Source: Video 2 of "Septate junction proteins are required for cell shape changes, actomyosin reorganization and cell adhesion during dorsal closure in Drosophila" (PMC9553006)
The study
The authors examine Drosophila embryos mutant for core septate junction proteins (Mcr, Coracle, Neurexin-IV) during dorsal closure, when the lateral epidermal sheets move over the amnioserosa, the tissue temporarily covering the dorsal surface.

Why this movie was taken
It follows one living Mcr1 (strong loss-of-function) embryo, for comparison with a wild-type embryo and other mutants. Embryos were mounted at late germ band retraction or early dorsal closure. Dorsal view, one panel, greyscale: the signal is tdTomato-tagged E-cadherin, which marks cell outlines at adherens junctions. Each frame is a projection of 8-20 planes, 2.4 µm apart, from a spinning disc confocal with a 20x objective. Frames are stated to be 12 min apart; 34 frames. No clock or scale bar is visible in the frames supplied.

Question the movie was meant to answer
How do the dorsal opening, the tissues around it and the E-cadherin signal change over time in this embryo?

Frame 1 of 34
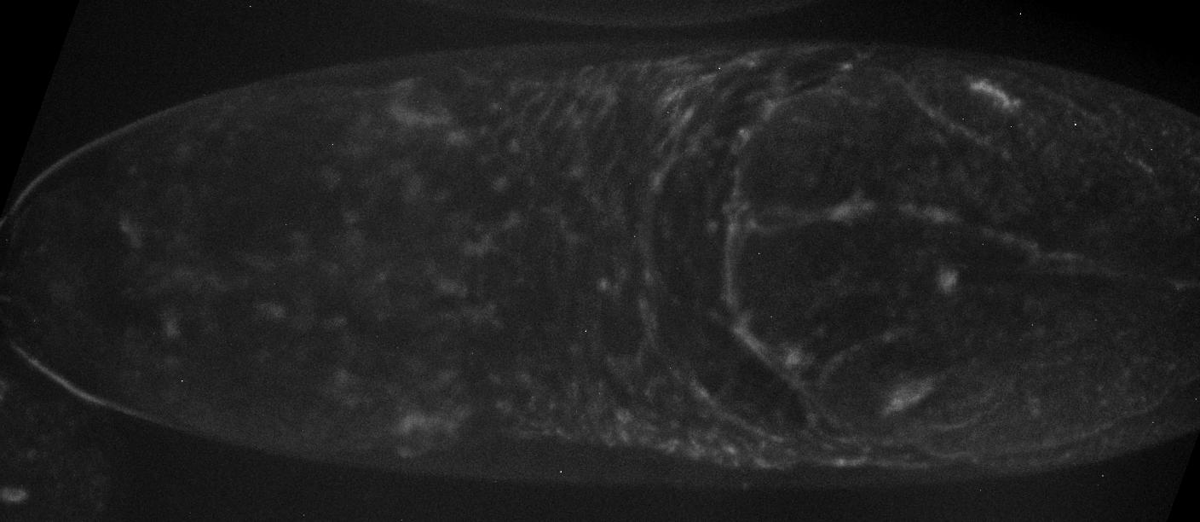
Dorsal closure seals the embryo's back using two joined epithelia: the amnioserosa, a thin sheet over the yolk, and the lateral epidermis on either side. In wild-type embryos, amnioserosa cells contract apically and are internalised, an actomyosin cable tensions the epidermal leading edge, and the two flanks zip together from both ends of the opening. E-cadherin junctions carry these forces between cells. Mcr, Coracle and Neurexin-IV are known for building the septate junctions, lower on the lateral membrane, that later form the barrier to paracellular leakage. The experiment asks whether losing Mcr also disturbs this earlier movement and the tissues around it.

The embryo appears to be at the start, probably still retracting its germ band. E-cadherin outlines a broad, midline-grooved lobe with a sharp curved edge, which I read as the germ band's tail end, although the orientation is unlabelled and head lobes are an alternative. Narrow, elongated cells curve around that edge, probably amnioserosa or adjoining epidermis bent around it. No clean, eye-shaped opening with two facing leading edges is visible yet. E-cadherin is faint and patchy, but with epithelia curving out of focus and no wild type alongside, that cannot yet be credited to loss of Mcr.

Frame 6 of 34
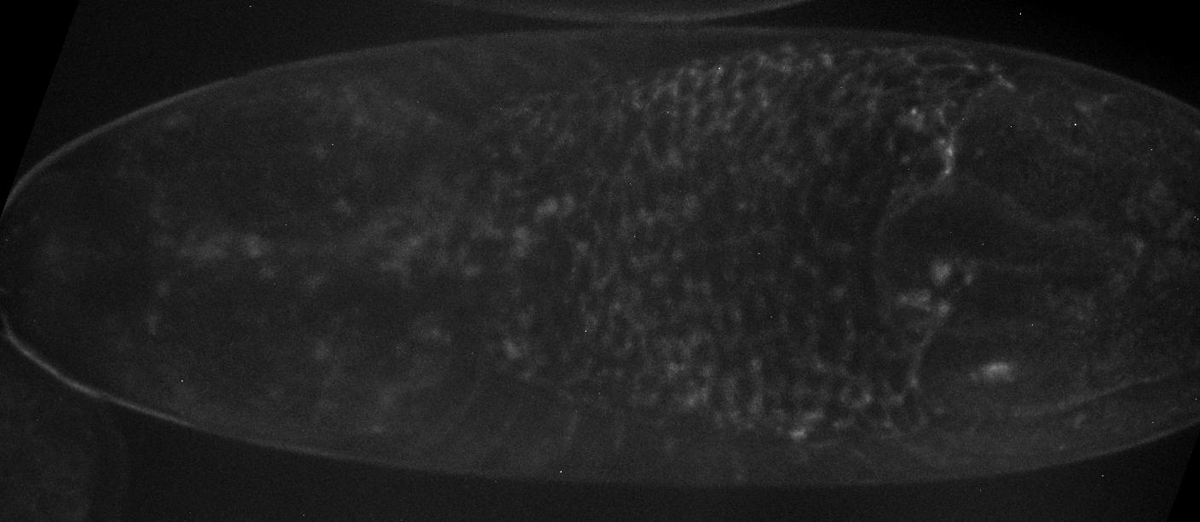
The germ band is completing its retraction, uncovering the surface that closure will later have to seal. Over about 60 minutes the grooved lobe withdraws steadily, slightly faster toward the end, which strongly favours the tail-end reading over head lobes and puts posterior on the side it retreats toward. Behind it a mesh of E-cadherin-outlined cells, probably amnioserosa, first widens along the flanks and then spans the dorsal surface. Bent, elongated cells give way to more compact ones. In other embryos, amnioserosa cells likewise shorten along their long axis and help pull the germ band back, though some cells here may simply have come into focus.

The tail edge retreats unevenly: bright E-cadherin borders run along both sides, while a dim, rounded central bulge lags, perhaps hindgut or tail tissue. The leading edges are not yet visibly converging. This Mcr embryo can therefore still reshape tissues on this scale, but without wild type a delay cannot be judged.

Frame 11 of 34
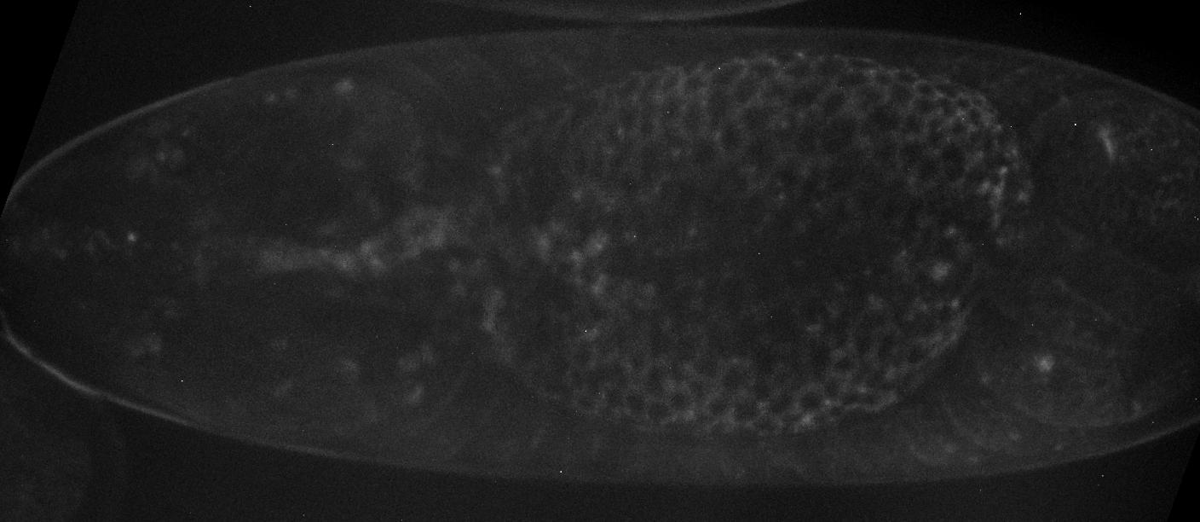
The germ band finishes retracting, leaving the amnioserosa as a broad oval sheet framed by epidermis: the opening that dorsal closure must now seal. Most of the posterior movement comes in the first 24 minutes, as the lagging central bulge withdraws from the sheet. The border then barely advances, suggesting a change from retraction to a holding phase. It stays uneven, with amnioserosa reaching further back on one flank.

E-cadherin now outlines rounder, polygonal amnioserosa cells along the flanks, consistent with cells relaxing from their earlier elongation. Small, bright, crowded outlines persist at the further posterior corner, perhaps cells bunched as the tail pulled past. The sheet's centre is dim, but its curvature out of the imaged planes could explain that as easily as weaker junctions.

The lateral edges have hardly converged, so sustained closure is not yet evident. Further forward, E-cadherin signal consolidates into a midline strip between the head lobes, probably as tissue there narrows or comes into focus.

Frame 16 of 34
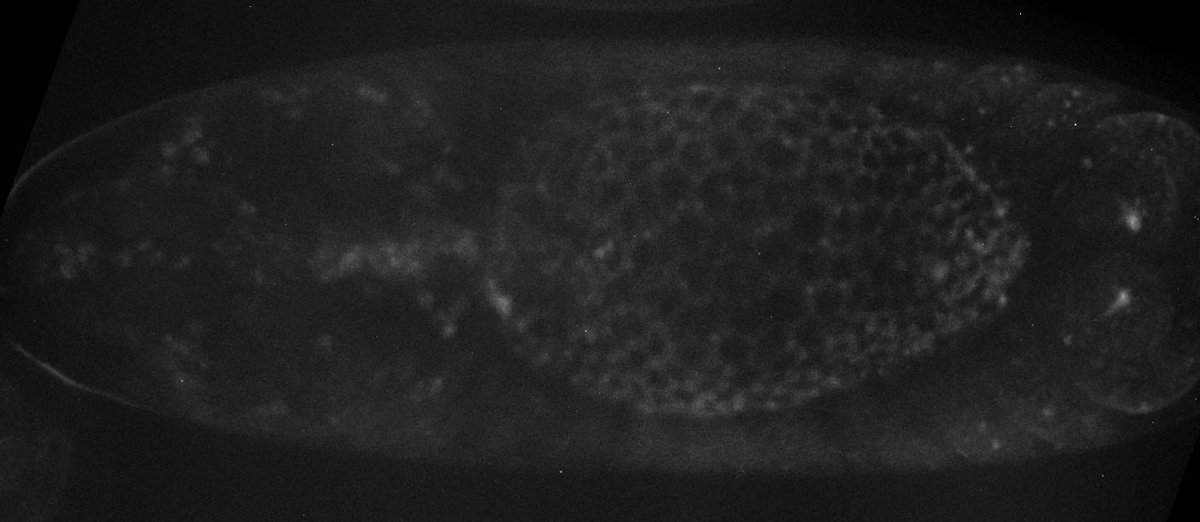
Early dorsal closure now appears to be under way: the opening narrows steadily by roughly an eighth over 60 minutes while its length barely changes. The flanks are therefore converging without obvious zipping from the ends, probably through amnioserosa contraction and leading-edge tension. The posterior asymmetry resolves first, within about 24 minutes, as the lagging flank catches up and the end tapers to a point. One posterior edge then becomes a straighter E-cadherin-rich line, consistent with tension along the leading edge, though actomyosin is unlabelled.

E-cadherin outlines across the sheet's centre appear abruptly in the fourth frame of this interval as the imaged plane shifts, so the earlier dimness was largely focus, not junction loss. Small, bright cells stay crowded posteriorly.

Behind the opening, two E-cadherin-rich foci, probably the invaginating posterior spiracles, move toward the midline, fastest midway, leaving about a third of their original separation. The tail epidermis is thus still being reshaped in this Mcr embryo.

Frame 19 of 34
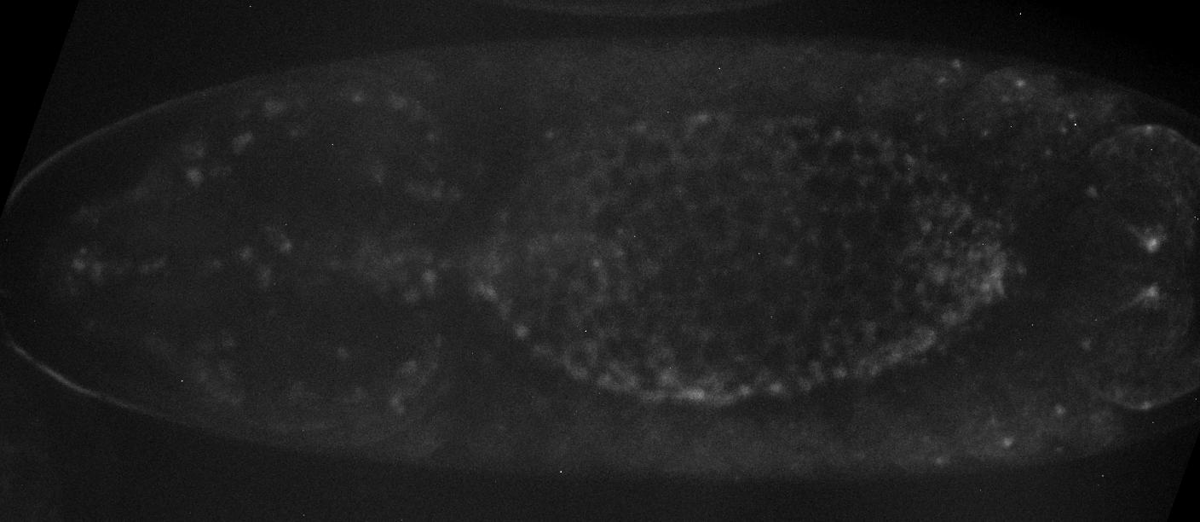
Dorsal closure continues and probably quickens: the opening loses roughly another seventh of its width in 36 minutes, at a steady pace, against an eighth in the previous 60. One flank advances about twice as far as the other, though slight rolling of the embryo could contribute. The opening's length shrinks only a few percent, so convergence of the flanks still dominates, probably driven by amnioserosa contraction and leading-edge tension.

At the posterior corner, the small, crowded cells gather into a compact, E-cadherin-rich cluster and the tip pulls slightly forward, perhaps the first sign of zipping, although no seam is resolved. The straight posterior edge becomes broken and indistinct; focus may explain this as well as lost tension. Central amnioserosa outlines also blur without any visible tear.

The presumed spiracles lose another third of their separation while shifting backward, so tail remodelling accompanies closure. At the front, the midline strip fades and breaks up as E-cadherin patches in the head lobes become more distinct, perhaps a depth change.

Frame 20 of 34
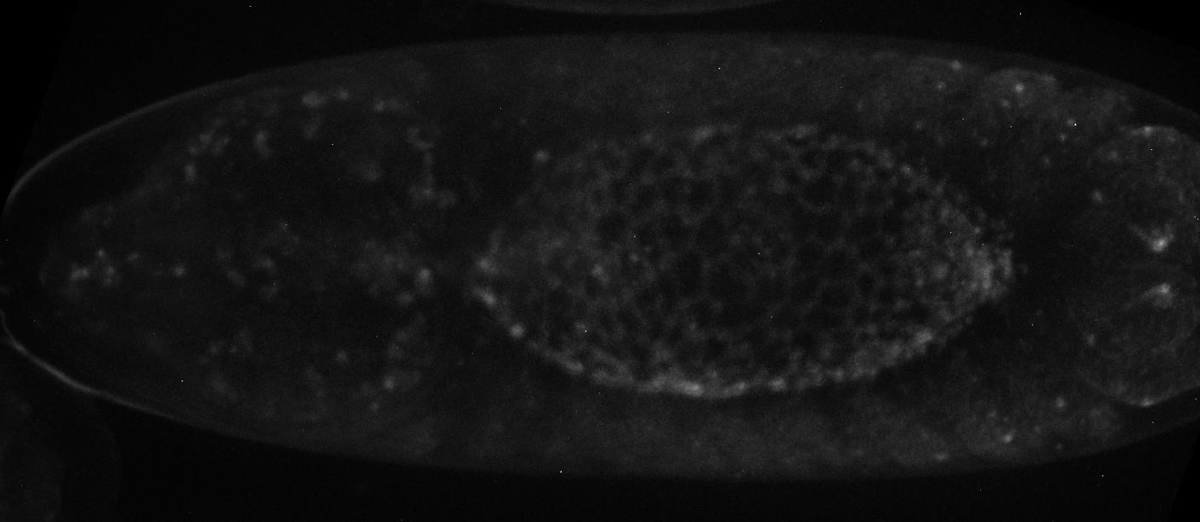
The flanks keep converging, and the amnioserosa is still a continuous sheet as it shrinks. The opening narrows by roughly another twentieth in 12 minutes, in line with the recent pace. E-cadherin now outlines polygonal cells across the whole sheet, larger in the middle and smaller toward the ends. The outlines sharpen as the background drops abruptly even outside the embryo, so the clearer view comes from changed imaging, not stronger junctions. The earlier central blur was therefore mostly haze or focus, and loss of Mcr has not abolished these junctions. The size gradient could reflect stronger apical constriction at the ends, but curvature also foreshortens cells there.

The posterior flanks look straighter and meet in a sharper, E-cadherin-rich corner, consistent with a tensioned leading edge. The tip does not move further forward, which weakens my earlier suggestion of zipping.

The presumed spiracles shift slightly backward while their separation barely falls, so their approach to the midline has slowed, at least for now.

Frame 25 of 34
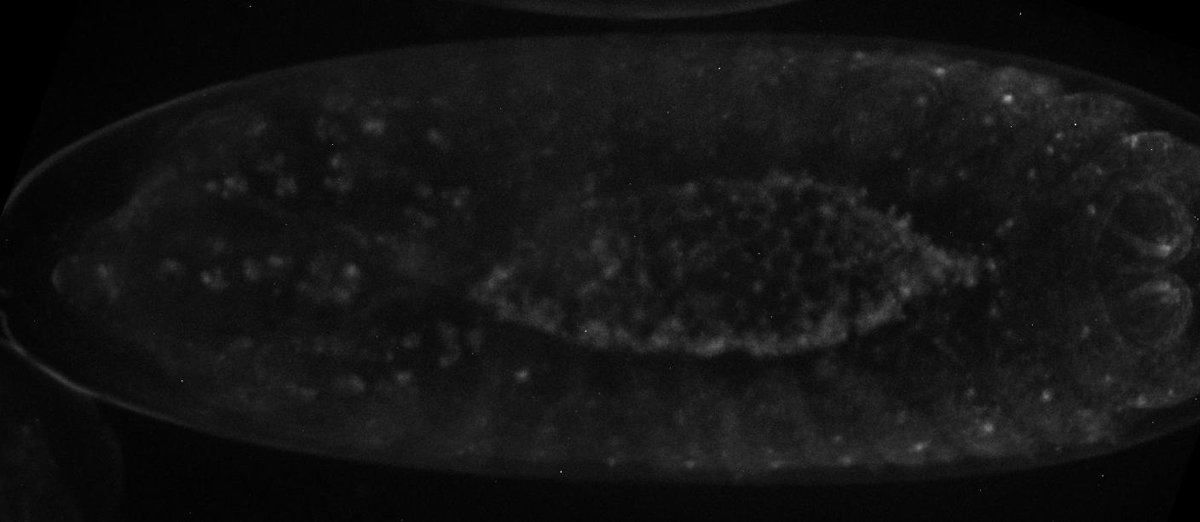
The dorsal opening closes faster than before, though not throughout: it loses about a third of its width in 60 minutes, most of it in the first 36, and then narrows at less than half that rate. Both flanks advance. The amnioserosa stays continuous and crowds along its margins and at its posterior end. Cells in the middle shrink only modestly, if at all, and less than the sheet as a whole. Contraction or inward folding near the edges therefore probably absorbs much of the loss. The centre dims late, which could mean the sheet is sinking out of focus.

From about 24 minutes the posterior corner draws into a narrow, E-cadherin-rich tail, although its tip barely moves forward. The flanks are therefore coming together there, perhaps beginning to zip, but no seam is resolved. The edge beside this tail turns jagged, with short projections, which weakens my reading of a smooth, taut leading edge; uneven tension or crowded amnioserosa cells could explain it.

The presumed spiracles come to lie side by side at the midline and almost stop approaching. They acquire curved, concentric outlines, supporting invagination. In the head, E-cadherin patches regroup into rounded clusters, perhaps as head tissues remodel or deeper organs enter focus.

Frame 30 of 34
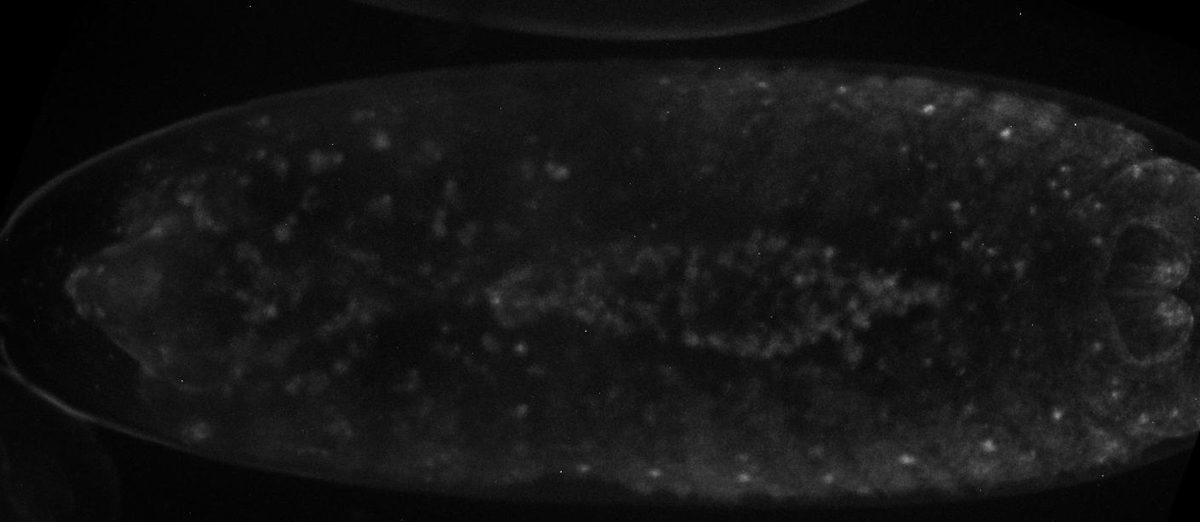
Dorsal closure is now shortening the opening as well as narrowing it. Over 60 minutes the flanks converge by about another third of the opening's width, faster in the first 24 minutes than afterwards, while the posterior tip pulls forward mostly between 12 and 36 minutes and then nearly holds. This is better evidence for zipping than before, although I still see no seam. The front half narrows to a strip, leaving the widest part further back.

The amnioserosa stays crowded, without a visible tear, but its E-cadherin mesh fades into separate spots and its border grows ragged. The sheet is probably contracting and sinking beneath the epidermis; focus or disorganised junctions could contribute.

The presumed spiracles keep the same small separation, side by side at the midline, while the curved outline they share becomes more distinct. At the head, a distinct lobe appears, its rear boundary shifts forward and its tip narrows, perhaps as head involution begins. Mcr loss has therefore not stopped closure up to this point.

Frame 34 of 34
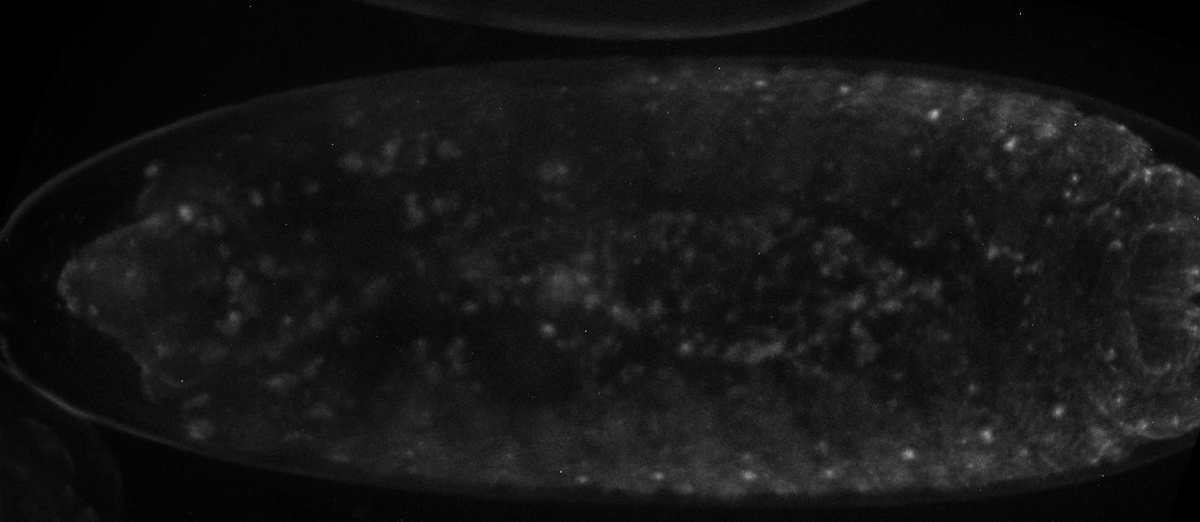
The opening widens again instead of closing. The E-cadherin-marked field grows by about a fifth across its middle within 24 minutes, most of it in the first 12, and then holds; the rim moves outward on both flanks while the posterior tip stays in place. The rim is still traceable when it first spreads, so this is not only lost focus; afterwards the mesh and borders break into clumps. Recoil of a weakened amnioserosa, or gut and yolk bulging beneath it, could produce this, but nothing here reports tension. I see neither a clear tear nor a completed seam.

The front behaves differently: its pointed loop condenses into an E-cadherin-rich wedge slightly further back by 36 minutes, then becomes a diffuse knot. This may be crowded amnioserosa at an advancing front end.

The head lobe edges forward and its shoulders stand out, which weakens my suggestion of head involution. The presumed spiracles shift backward late.

Closure is not visibly complete about 4.5 hours after retraction ended, by the stated interval. In the study's wild-type movie, the flanks meet about 150 minutes after the spiracles are as close together as they were here at frame 18. This embryo is still open after 192 minutes, so its closure is late relative to that one embryo. Matched temperature and more embryos are needed to credit this to Mcr.

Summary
Dorsal closure seals the embryo's back as the amnioserosa contracts and the epidermal flanks are drawn over it; E-cadherin junctions carry force between cells. By the stated interval, the germ band retracted until about 120-144 minutes, leaving a broad amnioserosa framed by epidermis. From 120 to 216 minutes the opening lost roughly a quarter of its width while its length barely changed, so the flanks converged before the ends clearly did. Narrowing was fastest from 228 to 264 minutes, and by 288 minutes the opening was about half its 120-minute width, with cells crowded at its margins. By 348 minutes it was about a third as wide and its posterior tip had pulled forward, suggesting zipping, though no seam was resolved. Its E-cadherin mesh had become spotty and its border ragged. From 348 to 372 minutes the opening widened again by about a fifth, and it stayed open and clumped through 396 minutes. The presumed posterior spiracles had drawn together by about 264 minutes, and the head narrowed into a lobe.

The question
The opening forms (frames 1-11), narrows (11-25), also shortens (25-30), then partly re-widens (30-34) without closing. The surrounding tissue keeps remodelling: the presumed spiracles converge (1-23) and the head changes shape (25-34). E-cadherin outlines a continuous amnioserosa mesh through frame 20, so junctions are not abolished; the mesh turns spotty by frame 30 and clumped by frame 34. Focus shifts, tissue sinking and a change in imaging between frames 19 and 20 prevent reading signal changes as E-cadherin levels. In the study's wild-type movie the sheet keeps its mesh until late, a midline seam forms and nothing reopens; its flanks meet about 150 minutes after the spiracles reach a spacing that this embryo reached 192 minutes before its last frame. Closure here is therefore late and interrupted relative to that embryo. One embryo of each, with temperature unknown, cannot establish a typical phenotype. In earlier work about 98% of scored Mcr1 cuticles had head involution defects but only about 20% had dorsal closure defects (PMC4978892), so a late-closing embryo might still seal.

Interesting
1. The late re-widening and E-cadherin clumps (frames 31-34) could reflect a failing amnioserosa, delaminating or dying cells, or pressure from below. The study's cora and Nrx-IV movies also end with bright clumps around an unsealed dorsal region, which favours a shared weakness, but depth also changes. Full z-stacks with membrane and caspase reporters, and laser cuts to measure tension, would separate these.

2. The head ends as a narrow lobe with distinct shoulders, separated from the envelope (frame 34). Head involution may be incomplete, as is common in Mcr1 mutants (PMC4978892), but it could simply be unfinished; the wild-type movie does not show the whole head. Longer imaging, cuticle preparations of the head skeleton and Mcr rescue would test it.

3. The lateral epidermis shows E-cadherin foci at nearly even intervals, clearest along one flank in frame 34 and partly visible in frame 25. The wild-type movie shows similar rows on both flanks, so these segmental structures, perhaps tracheal openings or sensory organs, form without Mcr. Co-labelling tracheal and sensory-organ markers would identify them.

